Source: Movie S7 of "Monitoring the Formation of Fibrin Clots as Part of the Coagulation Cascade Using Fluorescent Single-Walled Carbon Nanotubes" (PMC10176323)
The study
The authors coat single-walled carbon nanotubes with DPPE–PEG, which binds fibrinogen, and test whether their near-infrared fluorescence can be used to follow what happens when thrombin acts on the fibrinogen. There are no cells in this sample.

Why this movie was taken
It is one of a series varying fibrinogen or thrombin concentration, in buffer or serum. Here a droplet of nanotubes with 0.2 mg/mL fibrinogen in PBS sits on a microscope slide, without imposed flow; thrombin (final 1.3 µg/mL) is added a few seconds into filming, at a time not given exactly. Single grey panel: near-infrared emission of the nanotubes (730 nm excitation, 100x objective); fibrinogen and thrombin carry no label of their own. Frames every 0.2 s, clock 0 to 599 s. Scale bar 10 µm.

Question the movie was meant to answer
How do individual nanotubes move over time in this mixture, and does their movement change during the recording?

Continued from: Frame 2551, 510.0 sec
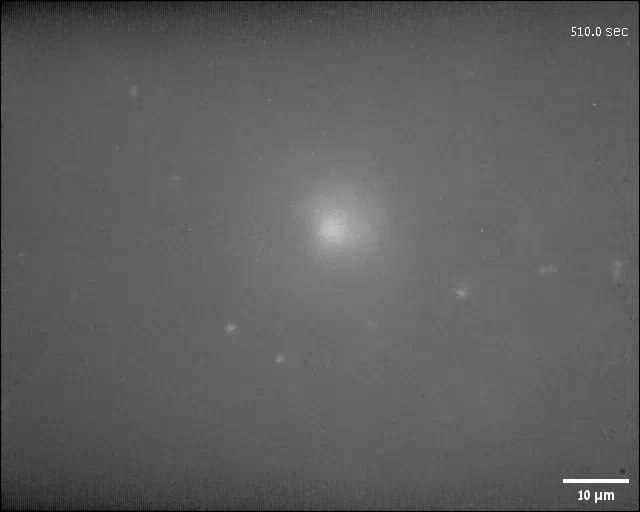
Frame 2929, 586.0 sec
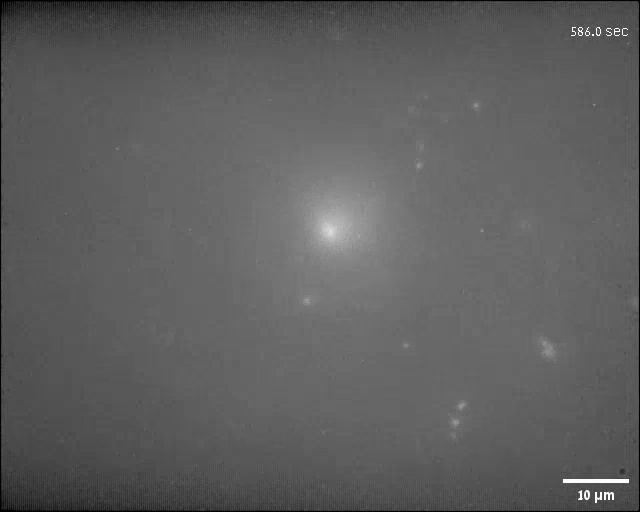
Multi-part nanotube clusters are still drifting through liquid near the end of the recording, but beyond the glow one reporter almost stops. The spot to its lower left at 510 s can be followed with hardly a gap to 559 s and stays within about 4 µm for the whole time; its displacement grows little between 8 and 12 s, as for a loosely confined body. It then fades at 560 s, and a faint spot at 573 s a few micrometres away may be the same reporter leaving, so permanent trapping is not shown. Local fibrin strands could hold it loosely. It also sits in the slack zone between opposing inward drifts, where a large cluster that diffuses slowly would linger without any tether.

To the right the flow has not stopped: one cluster travels about 15 µm from 513 to 529 s, and a pair keeps together while moving about 22 µm from 558 to 580 s, roughly 1 µm per second. From about 572 s a cluster of three or four spots enters at the lower right, turns as it drifts, and becomes the chain of about three spots at 586 s; an irregular cluster roughly 4 µm long follows. These fit growing aggregation. Fibrin oligomers may bridge them, although without a thrombin-free control this remains a guess; no anchored, field-wide gel is evident.

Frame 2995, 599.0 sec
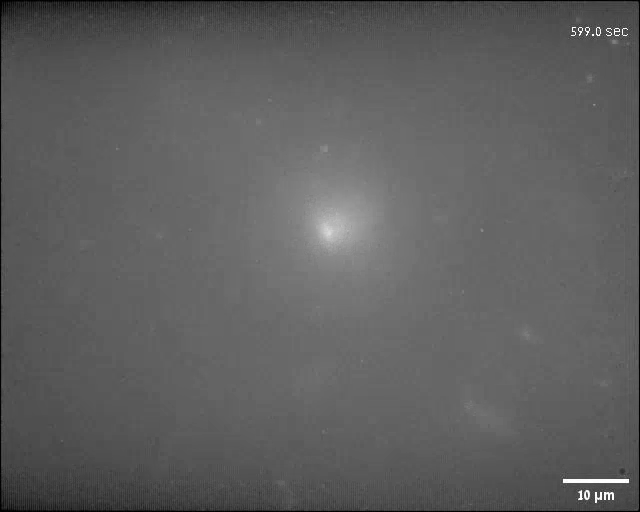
Flow is still carrying nanotube clusters through liquid as the recording ends, so no anchored gel has formed here about 9.5 min after the probable thrombin addition. The irregular cluster and the chain seen at 586 s each drift leftward about 3 to 4 µm every 2 s and blur out of view. Two newcomers follow: one covers about 13 µm from 592 to 599 s, the other roughly 20 µm from 590 s. The drift on this side of the glow has therefore quickened to about 1.5 µm per second or more, from about 1 µm per second before. By 599 s these newcomers lie almost where the earlier clusters were, so over a 13 s gap they would pass for barely moving ones.

Fast transport hides how little the clusters wander: around the shared drift they still jitter by only about 1 µm per second along each direction. They are carried quickly but diffuse slowly, as large bodies or bodies in a thickened fluid would.

The faster newcomer spreads from about 4 µm to a diffuse streak of about 8 µm. Nanotubes loosely linked along fibrin could stretch or unfold like this, but tumbling and loss of focus fit too. Aggregation and slower random motion are supported; trapping is not, and fibrin's role remains unproven.

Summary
Thrombin should cut fibrinogen so that it assembles into protofibrils, fibres and finally a gel. Unlabelled fibrin is read indirectly, through nanotubes that bind fibrinogen: a network should confine them and oligomers might link them. From 0 to 24 s, nanotubes changed places within about 2 s, as expected of Brownian motion in liquid. At 25 s many came into focus and the diffuse background began a fall of about a quarter by 30 s. This is probably the thrombin addition, because other recordings of the series show a similar drop at 22 to 25 s. After that three things changed slowly. Random one-second steps shrank, from about 2 µm along each direction in the first minute to about 1.2 µm by 4 min and 1 µm or less later. The number in focus fell to about a quarter by 4 min and stayed low. And drift toward the illuminated centre, clear from about 60 s, came to dominate, reaching about 1.5 µm/s on the right at the end. From about 265 s, multi-part clusters appeared; the first stayed together for over 20 s while it folded. Nanotubes aggregated in moving liquid; no fibres or anchored gel were seen, and fibrin's role remains unproven.

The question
The movie answers this. Early nanotubes wander several micrometres and leave focus quickly (0–60 s). Their movement then changes in two ways. Random motion slows gradually, so that by about 4 min and later apparent diffusion is roughly a third of its early value or less, and bright reporters taken alone show it too. Two other recordings of the series, measured the same way, show no slowing over 10 min, so it is not an inevitable effect of filming; another slows until its reporters barely move, which this one does not. Meanwhile directed drift grows, carrying clusters at 0.7 to 2 µm/s. Trapping is not shown: the best candidate stays within about 4 µm from 502 to 559 s, but in a zone where inward drifts from both sides cancel. The slowing may come from larger clusters, a thickened fluid, loss of short nanotubes from view, or a focal plane nearer the glass.

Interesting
1. A cluster at 265–286 s carries a tail of spots that swings and folds back, and later clusters turn as they drift. Fibrin oligomers may tether nanotubes flexibly. I am confident of clustering and of the folding, but not of fibrin's role. Thrombin-free and hirudin-inhibited controls, GPRP peptide to block knob–pocket binding, and labelled fibrinogen would test this.

2. Reporters on opposite sides of the field drift toward each other, meeting near or just left of the glow. Light heating probably drives circulation in the droplet, with evaporation adding to it; attraction of the nanotubes along a temperature gradient is another option. I am confident of the convergence, not its cause. Such inflow could gather nanotubes and promote aggregation by itself. Lower light, a sealed chamber and inert beads would test this.

3. The diffuse background falls by about a quarter from 25 to 30 s, recovers about half of that by one minute, and then declines again. The recovery argues against a simple, lasting loss of emission per nanotube and favours mixing or settling of the droplet or focus. I am confident of the time course, not of the cause. Buffer-only addition at locked focus, with bulk spectra, would separate these.

